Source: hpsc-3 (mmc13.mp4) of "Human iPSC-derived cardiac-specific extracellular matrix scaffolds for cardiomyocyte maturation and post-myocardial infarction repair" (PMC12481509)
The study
The authors grow fibroblast sheets on micro-grooved PDMS (5 µm grating width, 8 µm pitch), remove the cells, and use the remaining extracellular matrix (ECM) as a scaffold for human iPSC-derived cardiomyocytes. They compare ECM from iPSC-derived cardiac fibroblasts, primary adult ventricular cardiac fibroblasts and dermal fibroblasts, with collagen-I-coated cover glass as a further comparison.

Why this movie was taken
It belongs to a set of videos used to assess contractile function after 7 days of culture, by tracking image deformation (digital image correlation). The label "hpsc" most likely means cardiomyocytes on ECM from iPSC-derived cardiac fibroblasts; this is apparently the third of four such videos. Single panel, greyscale-looking transmitted-light view with no evident fluorescent marker. The methods call these confocal videos, with analysed fields of about 704 × 532 µm; whether that applies to this file is unsure. No scale bar, clock or groove direction is printed. Frame interval is not stated, and many frames are repeats. The first frame is much darker than the last.

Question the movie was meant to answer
Do the cells on this matrix move, and if so where, in what direction, how strongly and how regularly?

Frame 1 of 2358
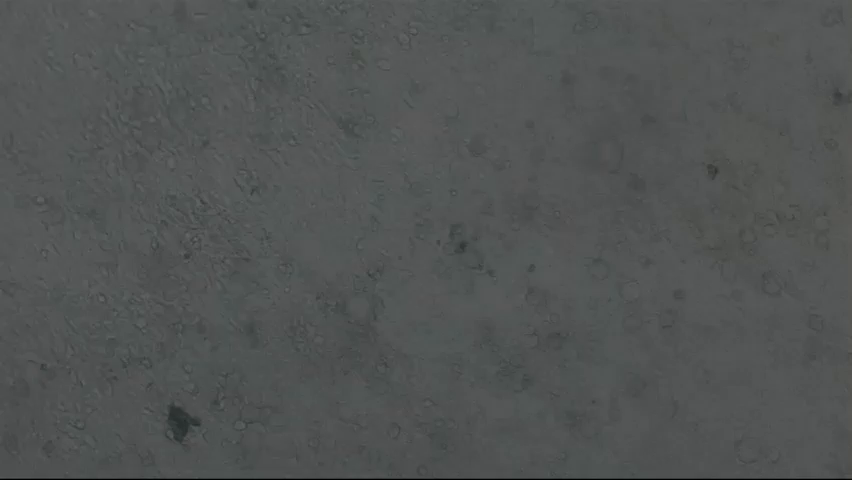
Human iPSC-derived cardiomyocytes are probably sitting here on a decellularised matrix laid down by iPSC-derived cardiac fibroblasts, after about a week of culture. In cardiomyocytes generally, an action potential opens L-type calcium channels, the entering calcium releases more from the sarcoplasmic reticulum, and troponin then lets myosin pull on actin so that sarcomeres shorten. Integrin adhesions pass that force to the matrix, while adherens junctions and gap junctions link neighbours mechanically and electrically. A well-coupled sheet should therefore pull together, and a matrix whose fibres kept the groove direction could align the myofibrils and give the shortening a preferred axis; on a similar matrix such cells formed an aligned layer that began to beat around day 5 [PMC10669368]. The movie tests this through displacement of the cells' own texture.

The culture looks unevenly populated. One side carries crowded, refractile cell outlines, some short and elongated with a roughly shared slant, which may reflect matrix guidance. The other side holds scattered, faint round profiles, either poorly spread or dead cells, or cells out of focus above or below the sheet. The compact dark clumps are probably aggregates or debris. Sarcomeres are not resolved, and the dim frame hides thin, well-spread cells, so the sparse side may not be truly empty. One still frame cannot show whether anything beats, or whether the layer is at rest or in mid-contraction here, so it should not be taken as the resting position.

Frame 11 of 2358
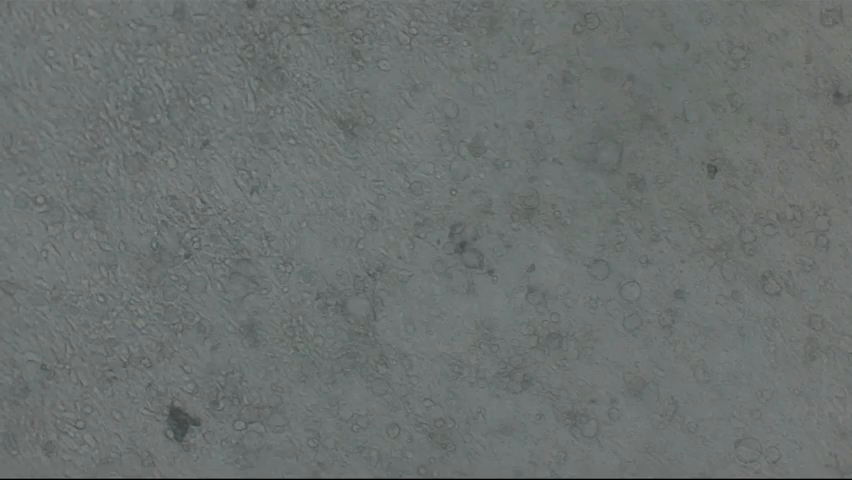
The cardiomyocyte layer is probably finishing a contraction. At the start its texture is displaced by a fraction of a cell outline, in different directions from patch to patch, and by about frame 9 it has sprung back close to the position it holds afterwards. Recoil this quick fits cross-bridges detaching as calcium is pumped back into the sarcoplasmic reticulum, with stretched matrix and neighbours pulling the cells out again. The dim opening frames make the size of the movement less certain, and the overall brightening is an exposure or fade-in effect, not a cell response.

The clearer view does revise the earlier picture of a sparse side: a faint, slanted grain runs among the round profiles there, so thin, spread cells, bare fibrous matrix or both probably cover that area. The shared slant would fit guidance by aligned matrix, although the groove axis is unknown. The smooth rings are probably rounded cells or large blebs lying on this layer. If so, they would be carried passively by any contraction beneath them.

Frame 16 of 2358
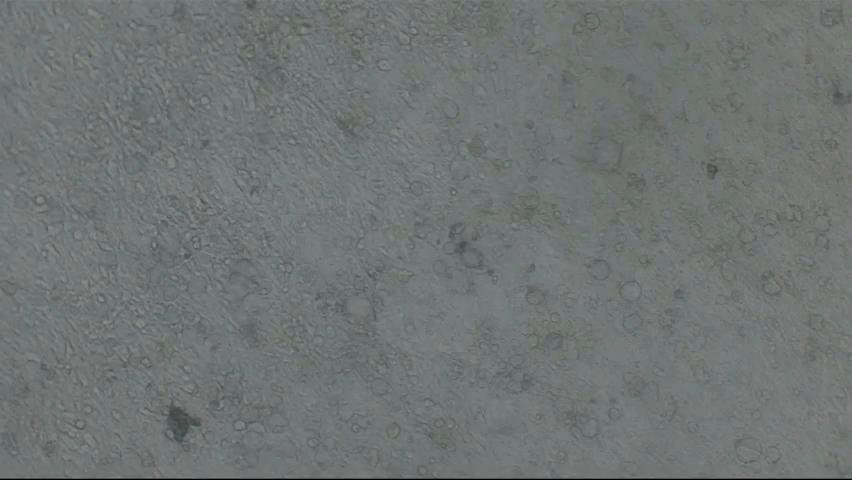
The cardiomyocyte layer is now at rest, in the pause after the contraction that ended as the movie opened. On the sparser side, the smooth rings, the paired and clustered round bodies beside them and the small dark clump all keep their places and mutual spacing. The slanted grain between the rings stands out slightly more as the image brightens, without a contraction-like shift.

This fits diastole: cytosolic calcium is presumably low, most cross-bridges are detached, and the matrix and junctions hold the cells at their resting length. The layer has little residual displacement left, so the fast part of relaxation was already over by the start of this stretch. One incomplete contraction says nothing yet about rate or regularity.

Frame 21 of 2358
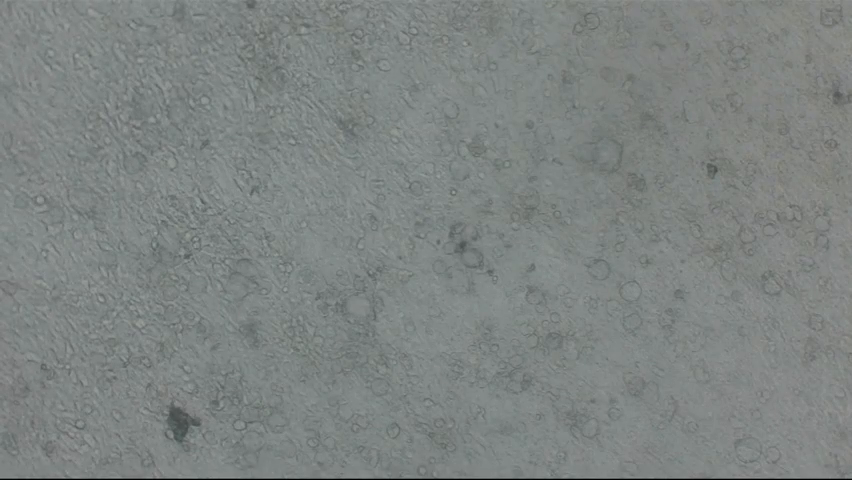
The crowded side of the culture, where the cardiomyocytes should be best coupled, stays at rest together with the sparser side. The elongated, slanted outlines keep their length and angle, and the rounded bodies and large dark clump among them hold their spacing. The only clear change is further overall brightening, which is not a cell response.

The whole layer therefore shares the same pause after its contraction, rather than one region lagging in a contracted state. A coupled sheet in diastole should look like this, with calcium being returned to the sarcoplasmic reticulum and few cross-bridges attached. Any movement left is a very small, slow settling in the same sense as the earlier recoil, as expected from the tail of relaxation. The length of the pause cannot be given in seconds, because the frame interval is unknown.

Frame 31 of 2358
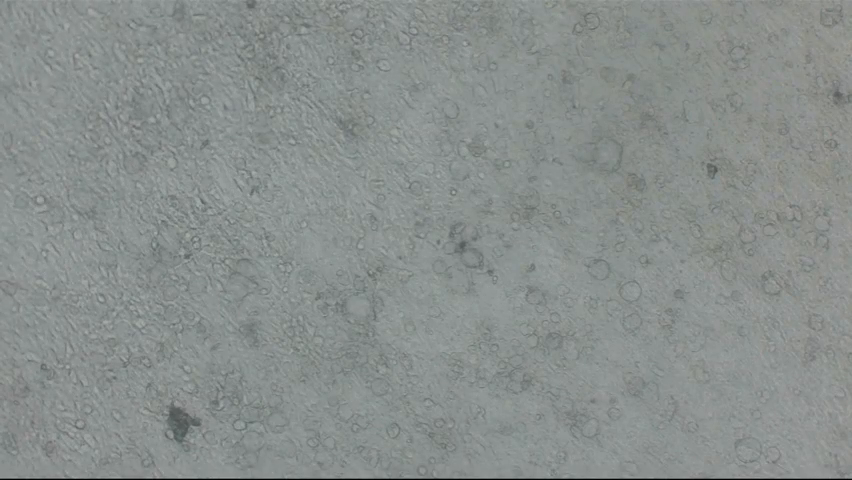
The cardiomyocyte layer stays in its diastolic pause. In the crowded area, the rounded bodies, small dark specks and slanted outlines between them keep the same spacing and angle, and the sparser side is equally still. The area that changed most did so through continued brightening, so that change is not strain.

Automaticity in such cells generally depends on a slow diastolic depolarisation toward threshold, which would be running silently now; nothing in this view reports voltage or calcium.

The clearer view does show the slanted grain running from the crowded cells toward the sparser area without an obvious break. That favours one continuous layer of thin cells, matrix or both, probably organised along a shared axis. If its cells are coupled, neighbouring regions should start their next contraction together, possibly most strongly along that slant; displacement confined to patches of one side would argue against good coupling.

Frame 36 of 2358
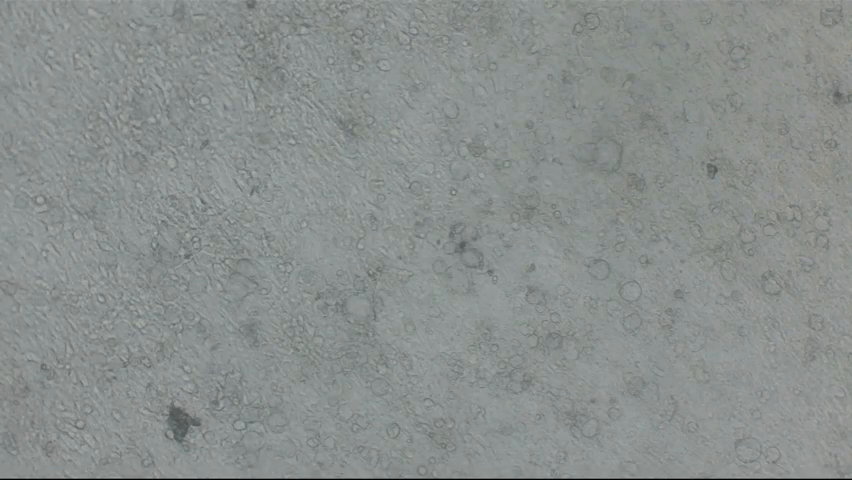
The cardiomyocytes remain at rest. In the crowded area, the paired round bodies, the small dark bar-shaped speck and the slanted outlines around them keep their mutual spacing and angle, and the sparser side is just as still. Myosin in these cells is therefore producing no measurable strain beyond the faint end of relaxation. Active cells held isometrically by a firm matrix are unlikely as the explanation, because the same layer recoiled measurably at the start of the movie.

The brightening has slowed, so this late-diastolic stretch gives a cleaner resting reference than the opening frames. A contraction should appear as a departure from this shape followed by a return to it.

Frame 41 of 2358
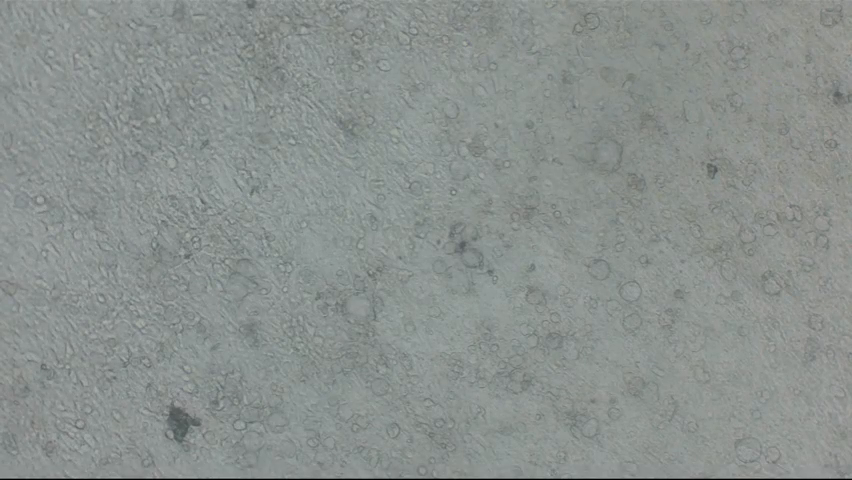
The cardiomyocytes are still in late diastole. In the transition zone between the crowded and sparser areas, the large pale round body, the dark clump with its attached rings and the slanted outlines beside them all keep their positions and spacing. The slight change in overall brightness moves nothing with it, so it is not strain.

This zone is informative because any pull from the crowded cells would have to cross it to reach the sparser side, and it should stretch or shift if one side shortened before the other. Neither happens, so no region has started its next contraction early. The cells here have now been quiet for several times as long as the opening relaxation took, which fits a slow spontaneous rhythm with a long rest between contractions; whether that rhythm is regular cannot be judged yet.

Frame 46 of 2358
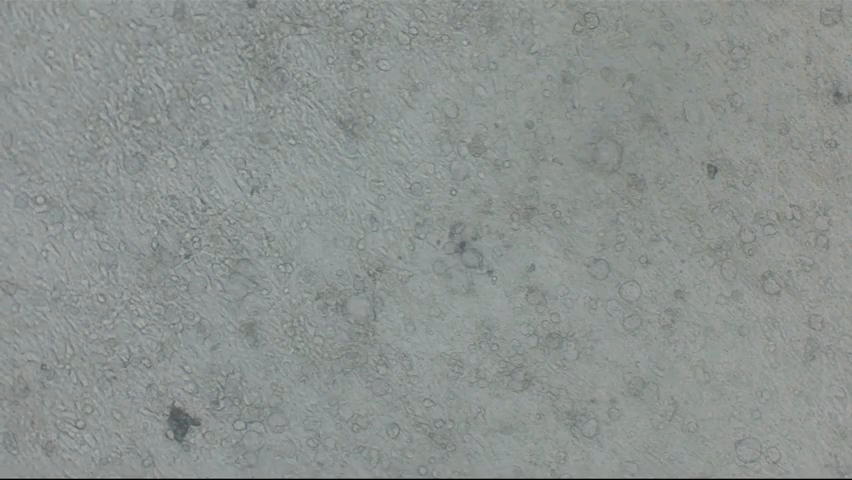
The cardiomyocytes contract. From rest at frame 41, the layer's texture jumps within a few frames to about two thirds of the displacement of a full beat, on both the crowded and the sparser side. An abrupt, shared start is what an action potential spreading through gap junctions would produce, with calcium-induced calcium release then switching on cross-bridges almost together; the electrical and calcium steps are inferred, not seen.

The movement is small, a fraction of the thickness of a ring outline in most places, so it is easily missed by eye. In the sparser area, a small dark clump and several rings are carried along with the layer, which shows that they are attached to it. The dark clump with its attached ring near the crowded edge shifts much less. Neighbouring patches move in different directions rather than sliding together, so this is internal shortening of the layer and not a shift of the dish.

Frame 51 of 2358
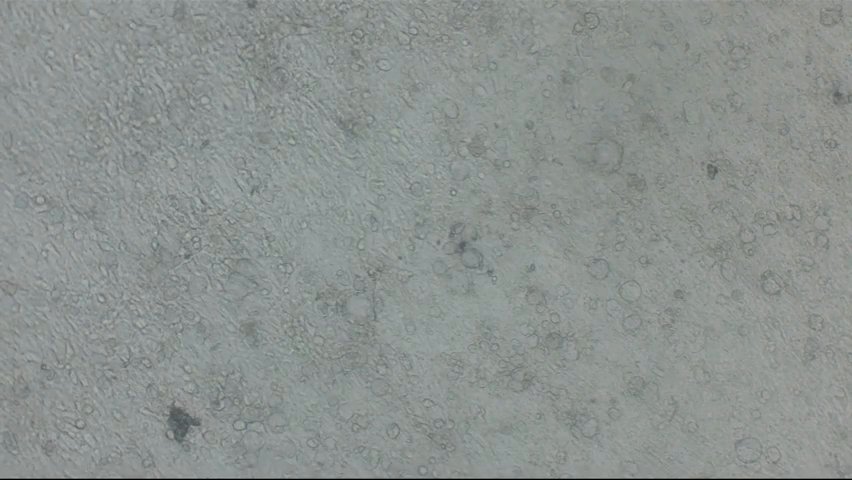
The cardiomyocyte layer reaches full contraction. The texture moves on to almost its largest displacement and holds near it, as expected while calcium stays high enough to keep cross-bridges cycling. The crowded and sparser sides take part to a similar degree, so thin, contractile cells, or cells pulling on shared matrix, extend among the scattered rings.

The pull has no single direction. Patches converge on local foci and on slanted bands that run roughly with the grain, while areas between them widen, probably because weaker or differently oriented cells are stretched by their neighbours. The strongest local shortening is about 2%, and most areas move less than half as far as the most active ones. The large dark clump on the crowded side and the pale round body at its inner edge lie in places that hardly move, so their steady spacing is a poor guide to whether the sheet beats.

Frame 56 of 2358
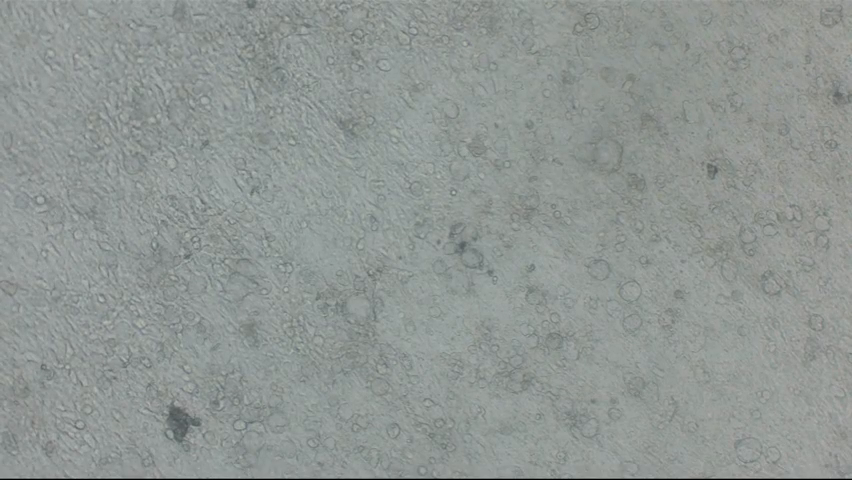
The cardiomyocytes hold their peak contraction briefly and then begin to relax. Displacement is still maximal at about frame 53 and has fallen to roughly half by frame 56, so the fast phase of relaxation is under way. Falling cytosolic calcium, mainly through SERCA uptake into the sarcoplasmic reticulum, would let cross-bridges detach, and the stretched neighbours and matrix then recoil. Patches move back along the paths by which they were pulled, which marks an elastic return and not a slip of the adhesions.

At the inner edge of the crowded cells, the large pale round body and the granular cluster beside it barely move, while the cell texture a short distance away recoils clearly. This edge therefore holds both active patches and nearly stationary points where opposing pulls cancel or attachment is firm. The beat lasts roughly a dozen frames at half height, much shorter than the rest before it.

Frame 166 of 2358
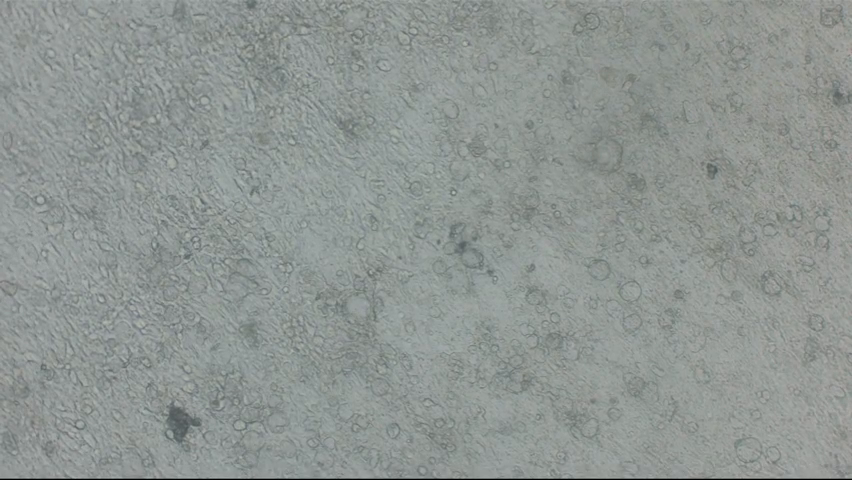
The cardiomyocytes finish the previous relaxation and beat twice more, starting near frames 99 and 148, so the layer is firing spontaneously and repeatedly. Each beat rises within a few frames, stays contracted for roughly 13 to 15 frames at half height and then returns to the same resting shape. The two pulls have nearly the same size, and the same patches move in the same directions.

Relaxation has a fast drop followed by a slow tail that continues through most of the rest. Cardiomyocyte monolayers studied elsewhere also show fast and slow relaxation phases, with the slow one tentatively linked to calcium extrusion by sodium-calcium exchange [PMC7511828]; slow viscoelastic recoil of the matrix could contribute here. The pauses end without slow drift of the contracted kind, so there is no sign of contracture or peeling. By frame 166 the second beat has almost fully relaxed.

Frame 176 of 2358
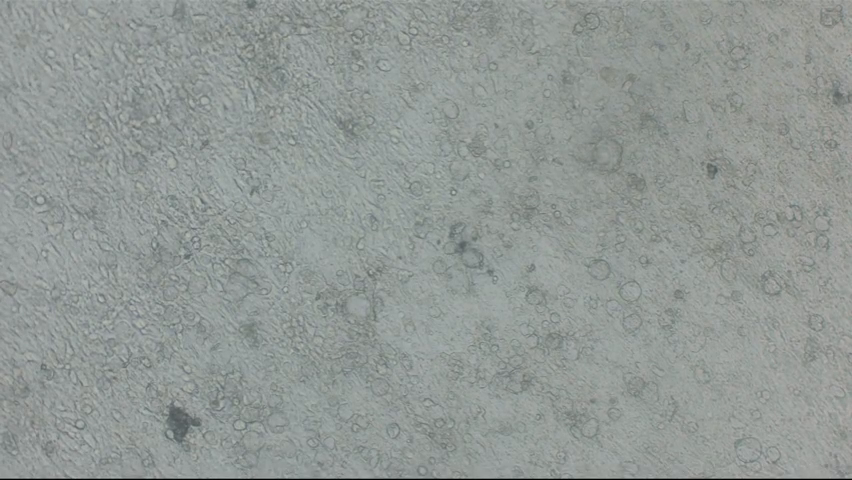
The cardiomyocytes complete the tail of a relaxation. At the start of this stretch about a tenth of the beat's displacement remains, and it disappears gradually over the next several frames, on both the crowded and the sparser side. This slow end of the beat fits the last calcium being cleared and the matrix and neighbouring cells settling elastically after the fast cross-bridge detachment.

Between the inner edge of the crowded cells and the sparser layer, the large pale round body, the dark clump with its attached rings and the small bodies trailing from it keep their distances, as they lie where the residual movement is too small to see. The layer returns to the resting shape it had before the beat, so neither contracture nor detachment from the matrix is building up. A small step in overall brightness here is an exposure change, not a cell response.

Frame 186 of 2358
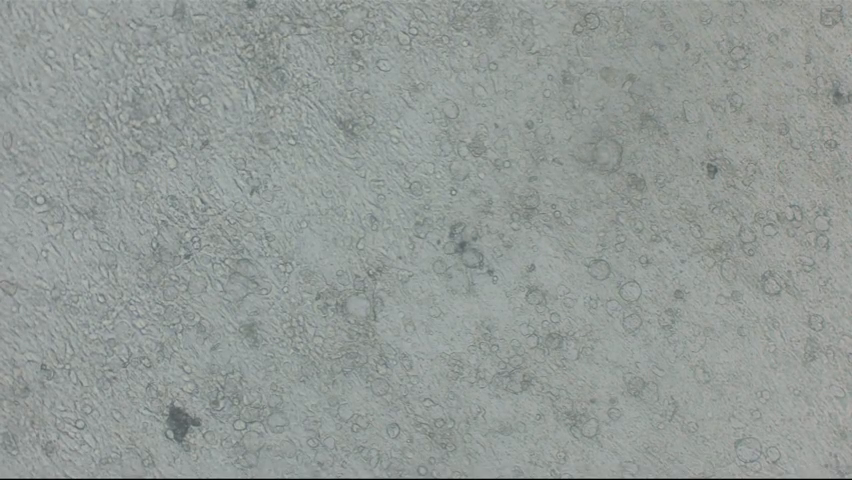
The cardiomyocytes are in diastole, with no new contraction in this short stretch. At the inner edge of the crowded cells, the large pale round body stays beside its dark granular cluster, the small ring and its larger neighbour keep their spacing, and the slanted outlines between them keep their length and angle. The remaining differences are mostly in brightness and sharpness.

The earlier beats show that this is a rest between contractions, not a failure to beat: cross-bridges are presumably mostly detached while the membrane drifts back toward threshold. The layer is close to the resting shape reached before the earlier beats. In the beats seen so far, pulls ran in several directions and did not simply follow the slant, so the slant remains evidence of organised texture and not of a single contraction axis.

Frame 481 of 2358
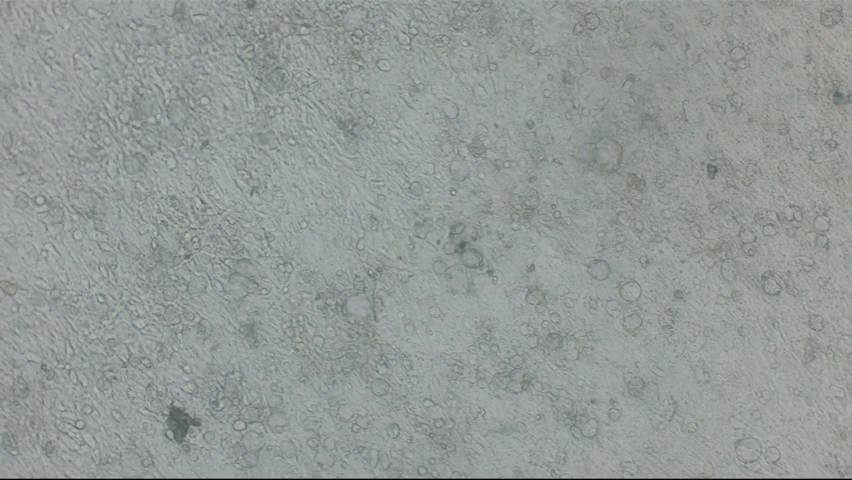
The cardiomyocytes beat six times in this stretch, about 50 frames apart and never less than about 44, with peak displacement differing by less than a tenth between beats. At an ordinary 30 frames per second in real time that would be one beat every 1.7 seconds or so; the true interval is not stated. Such steadiness suggests that one pacemaker region, or a well-coupled group of automatic cells, drives the whole field.

Each beat repeats the same map: a small dark clump and rings on the sparser side, patches near the crowded edge and patches within the crowded side move out and return together. The large pale round body, the dark clump with its rings and the granular cluster lie in quieter places, where opposing pulls balance or attachment is firm. Between beats the slanted outlines return to the same position, so adhesion to the matrix withstands repeated pulling. The stretch ends in late relaxation.

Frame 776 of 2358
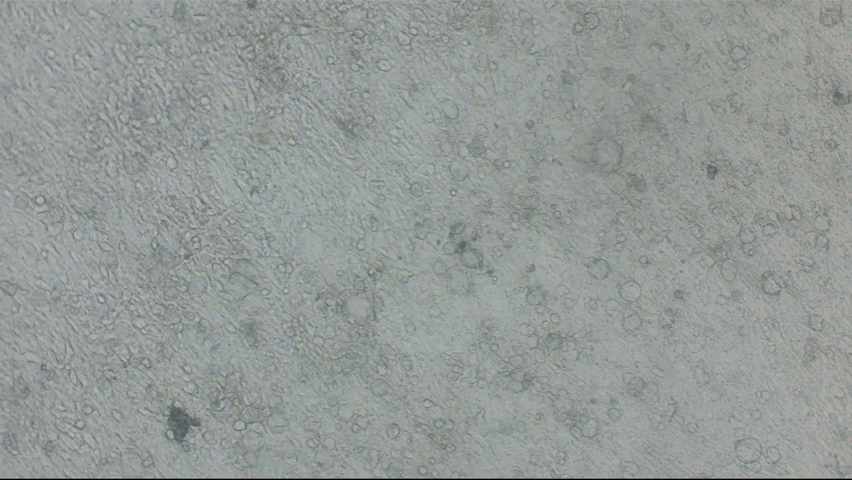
The cardiomyocytes keep a regular rhythm: five complete beats, about 54 frames apart, and a sixth just starting at the end of the stretch. Peak displacement stays within a few percent from beat to beat, so calcium release and cross-bridge force seem to recover fully during each rest.

The contraction starts almost together across the field, with the half-rise of different patches spread by only about one frame and no wave crossing it that can be resolved. That favours good electrical coupling, including through the sparser area. Relaxation is less uniform: some patches are half relaxed several frames before others. Local differences in calcium uptake, or early-relaxing cells being stretched by neighbours still contracting, could cause this. At rest, the dark clump with its rings and the pale round body return to the same spacing, with no contracture or peeling.

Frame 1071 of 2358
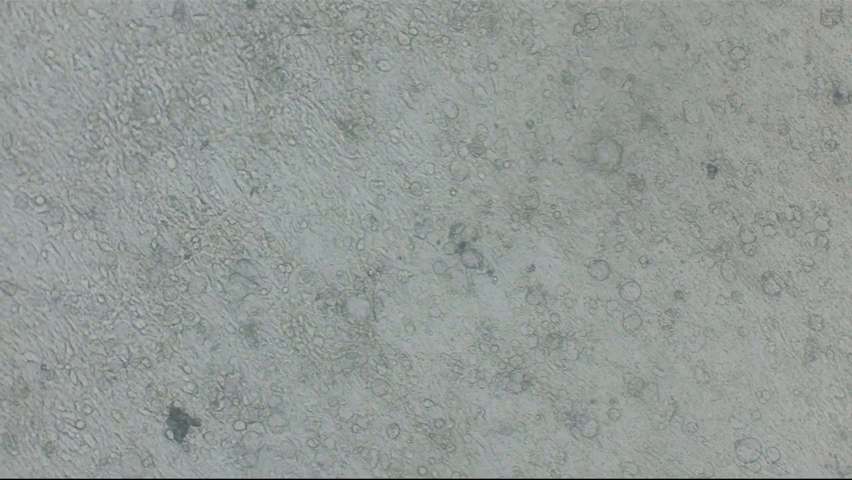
The cardiomyocytes complete the beat that had just begun and then beat five more times, again about 54 frames apart. The timing varies by only a frame or two, close to what the repeated frames would add, so the spontaneous rhythm is steady and no early or dropped beat appears.

In the slanted part of the crowded side, the outlines are pulled and released by small amounts at each beat, with the same patches leading the displacement each time. The fixed pattern suggests that it is set by where cells are well anchored, well aligned or strong, and not by a changing origin of excitation. The large pale round body and its granular neighbour stay nearly still because they sit between opposing pulls or on firm attachment. The layer returns to one resting shape after every beat, which argues against contracture, creep or peeling from the matrix. The stretch ends just after the last relaxation.

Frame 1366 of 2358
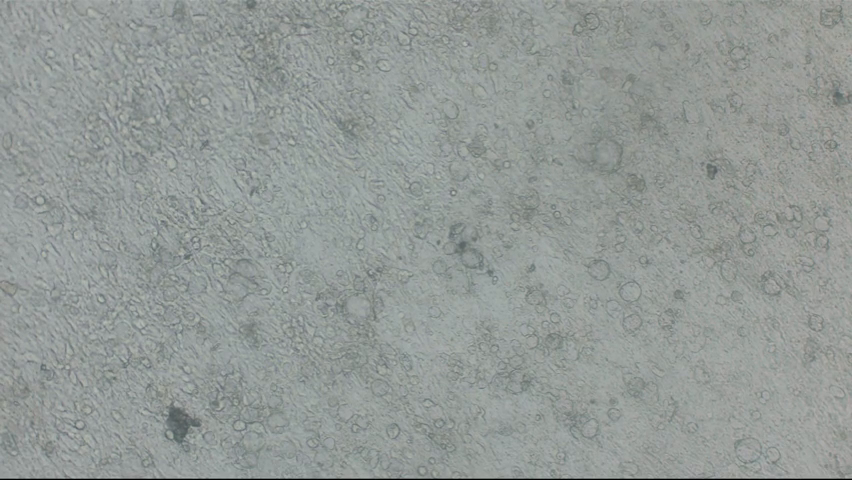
The cardiomyocytes beat five more times, about 56 frames apart, with unchanged strength. Each contraction again rises quickly, holds briefly and relaxes with a fast drop and a slow tail, so the rhythm and the shape of the beat are both preserved past the midpoint of the recording.

On the inner part of the crowded side, the small dark speck, the paired rings and the pale round body with its granular neighbours move very little, while texture close to them is displaced clearly. On the sparser side, several rings and a small dark clump ride with the layer at each beat and come back to the same place. They therefore adhere to the layer or its matrix and act as passive strain markers, although where they lie decides how much motion they show. The unchanged resting shape again argues against contracture, creep or peeling.

